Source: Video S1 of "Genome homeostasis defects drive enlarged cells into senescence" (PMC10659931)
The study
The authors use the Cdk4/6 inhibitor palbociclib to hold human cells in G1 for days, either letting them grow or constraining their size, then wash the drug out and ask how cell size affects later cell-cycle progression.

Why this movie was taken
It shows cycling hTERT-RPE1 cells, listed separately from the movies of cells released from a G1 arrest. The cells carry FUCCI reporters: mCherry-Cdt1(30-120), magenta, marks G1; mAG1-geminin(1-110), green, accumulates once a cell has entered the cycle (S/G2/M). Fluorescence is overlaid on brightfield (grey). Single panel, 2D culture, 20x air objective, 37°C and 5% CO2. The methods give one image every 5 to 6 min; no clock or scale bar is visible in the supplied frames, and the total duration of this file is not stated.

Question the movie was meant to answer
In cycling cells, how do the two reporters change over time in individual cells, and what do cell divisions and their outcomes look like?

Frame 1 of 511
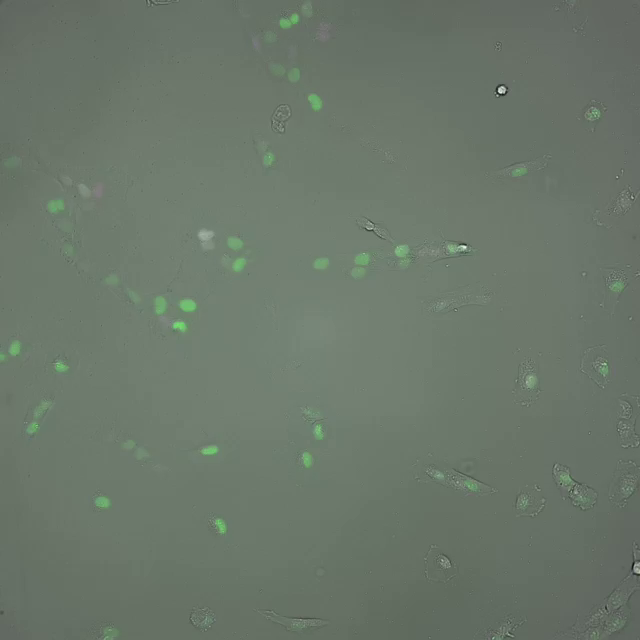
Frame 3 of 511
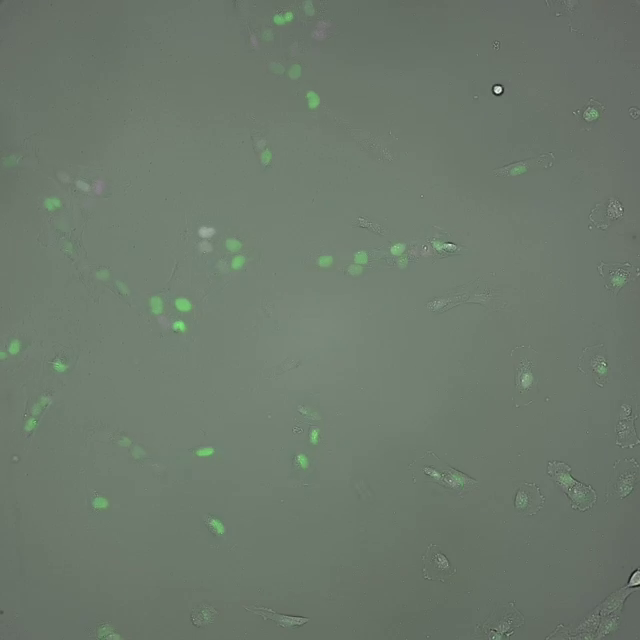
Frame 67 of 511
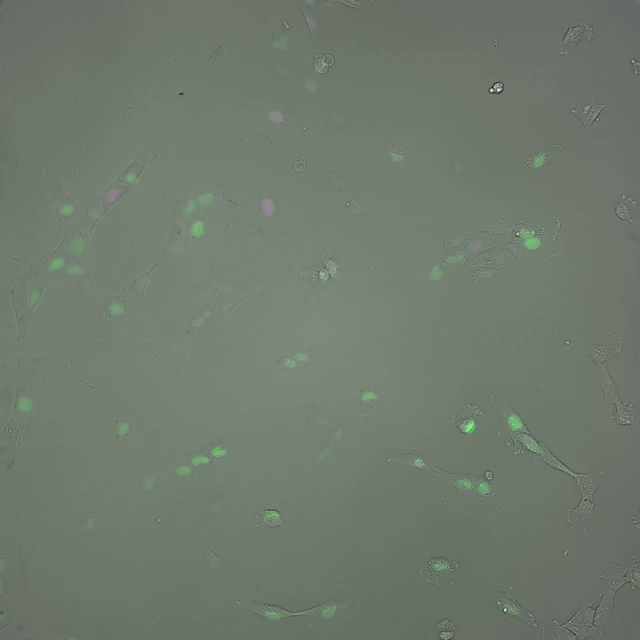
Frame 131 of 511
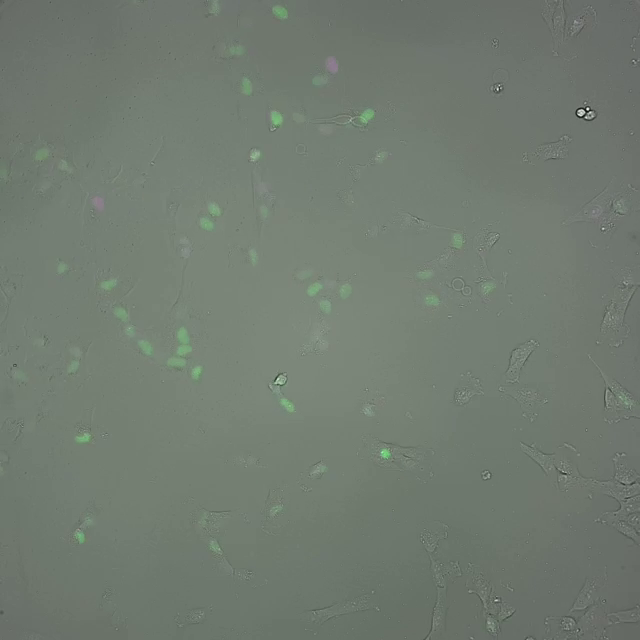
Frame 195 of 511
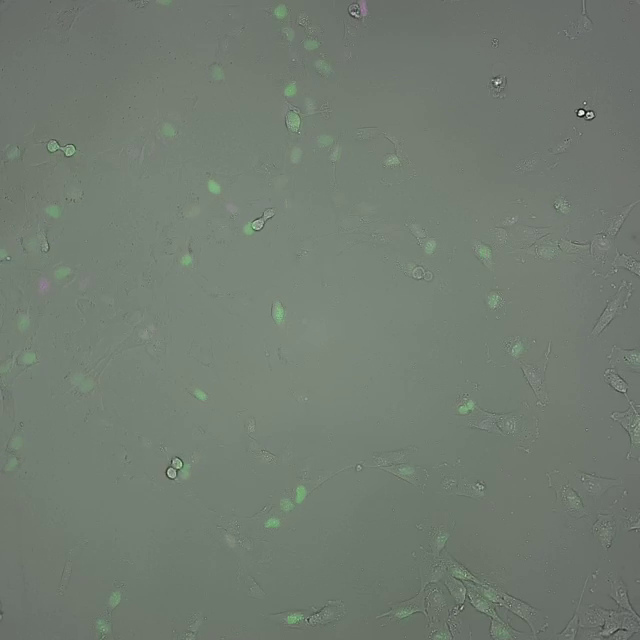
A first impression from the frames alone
A cell carrying both reporters loses geminin over hours without mitosis and becomes Cdt1-only. Frames show the nucleus changing from mixed signal to Cdt1-dominant without rounding or splitting. Its Cdt1 stays nearly level, and geminin falls much more slowly than in newborn daughters. Established: G1/S entry should do the opposite, gaining geminin and losing Cdt1. Inference: early withdrawal from S or G2 through APC/C-Cdh1 reactivation, or an aborted S entry. It happens in an undrugged cycling control, so it may be a spontaneous version of the exit studied after G1 arrest. A mitosis that ended just before frame 1 is an alternative, but the slow decay argues against it.

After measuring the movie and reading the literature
One undrugged cell abandons division and stays arrested
In an untreated culture of human cells, one cell carrying the marker of having entered the division cycle slowly lost it over several hours without dividing, and then kept only its resting-phase marker for about 12 more hours until it reached the edge of view.

Missing tests come first. This cell was already mixed at frame 1, so its phase is unseen. DNA content, p21, CDK2 and APC/C activity are not in the data, and I did not analyse the p53-knockdown movies. The claim is about one cell.

FUCCI-labelled RPE1 cells normally gain geminin and lose Cdt1 on entering S phase, then lose geminin abruptly around mitosis. The flagged nucleus in the cycling culture does the reverse. From about frame 9 to 65, green falls from 27 to 6 display units while magenta stays near 26 apart from one transient rise. It never rounds or splits, while several neighbours divide beside it. An independent linker follows it to frame 210, still magenta, at the top edge.

Artefacts do not explain the main change. Several other green nuclei hold their signal, and poor focus should dim both colours. Focus may explain the joint fall in frames 1-9. A mitosis just before frame 1 fits poorly: 38 tracked green-to-low falls took a median 2.5 frames, 95th percentile 15.2, against about 16-26 for the target on the same scale. Those falls were not each checked by eye and probably include the target.

Within the paper, two nuclei in mmc8 and one in mmc6 go from green through grey to magenta without dividing. Their geminin half-times are 18, 12.5 and 25 frames; the target, at 26, is slower than all three, though close to the last. The source names this "G2 slippage", common in released enlarged cells and very rare in size-constrained ones. The plots I opened score no slippage in untreated cells; supplementary figure images were not opened. Here it was the one genuine event flagged among 496 ever-green track fragments, with unknown sensitivity.

The observation is confirmed. The withdrawal reading is likely (about 0.65) but partly supported. An aborted G1/S entry (about 0.23) remains: other mixed nuclei here are in transit to green, and nuclear size does not establish 4N. Mechanism is untested.

The behaviour is known. RPE1-FUCCI cells revert from S/G2 to a G1-like state after prolonged CDK4/6 inhibition; cells leave S/G2 when CDK4/6 activity or mitogens are lost; RPE cells exit at 4C under replication stress, though that study saw only post-mitotic arrest in unperturbed cells. What is left as new is one undrugged example with a truncated history. Imaging from a preceding mitosis with PCNA and p21 reporters, then measuring DNA content, would decide it.

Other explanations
- Aborted G1/S entry (geminin rose while Cdt1 was still high, then fell back): about 0.23. For: mixed signal also marks normal G1/S; another mixed nucleus goes pink, white, then green, and the pale partner turns green; the pre-movie history is unseen; Cdt1 is high from the start. Against: starting geminin is near other green nuclei (21.5 against a median of 23.5); the sequence resembles slippage elsewhere. Not excluded.
- Mitosis or failed mitosis just before frame 1: about 0.08. For: lobed outline, adjacent partner. Against: most green-to-low falls take a few frames (median 2.5), and the partner behaves oppositely.
- Abnormal reporter turnover or a damaged cell: about 0.03. The cell stays attached and motile for about 200 frames.
- Bleaching, focus, display or overlap as the main cause: about 0.01. Magenta holds while several other green nuclei hold. Focus may explain frames 1-9.

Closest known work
Nearest: PMC8922273 (opened): RPE1-FUCCI cells enter S then revert to a G1-like state without mitosis (16% after 4 days of palbociclib; absent after p53 loss). Same line type and readout; it says the phenotype appeared specifically after prolonged drug. Left as new: one similar-looking undrugged cell.
- PMC10659931 (source, opened): same cells and reporters, same slippage, after prolonged G1 arrest.
- PMC10338338 (opened): post-restriction-point cells lose CDK2 activity, reactivate APC/C and exit with 4N DNA after mitogen or CDK4/6 loss (up to 15%). A DMSO exit percentage is plotted in its Fig 2a, which I did not view, so an undrugged baseline may already be in print.
- PMC9511499 (opened): RPE exit at 4C after etoposide; in unperturbed cells post-mitotic arrest was "the only state of arrest that we observed". This speaks against a common undrugged G2 exit.
- PMC5364389 (opened): endogenous damage raises p21 in undrugged RPE1, giving G1 arrest; G2 arrest under Nutlin or aphidicolin.
- PMC5418196, PMC6156224, PMC12316910 (abstracts only): G2 exit after DNA damage.

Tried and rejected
- Missed division: close-ups every 1-5 frames over frames 1-74 and every 1-4 over 80-114 show none.
- The target tracker's green spike at frames 100-108 came from neighbours; the nucleus stays magenta beside them.
- The second flag in the main movie (frame 486) is a tracker jump onto an existing magenta nucleus.
- A second mixed nucleus, at (260,101) in frame 52, goes pink, white, green.
- Following the target to frame 511: a magenta nucleus is near the top at the end, but identity is lost at the edge about frames 205-220, so full-movie arrest is not claimed.
- Withdrawn from my first draft: "none of 38 falls took 30 frames" as proof of difference (the target itself takes about 16-26 on that scale), and "comparison half-times bracket the target" (it is slower than all three).
- The first tracking script printed nothing.

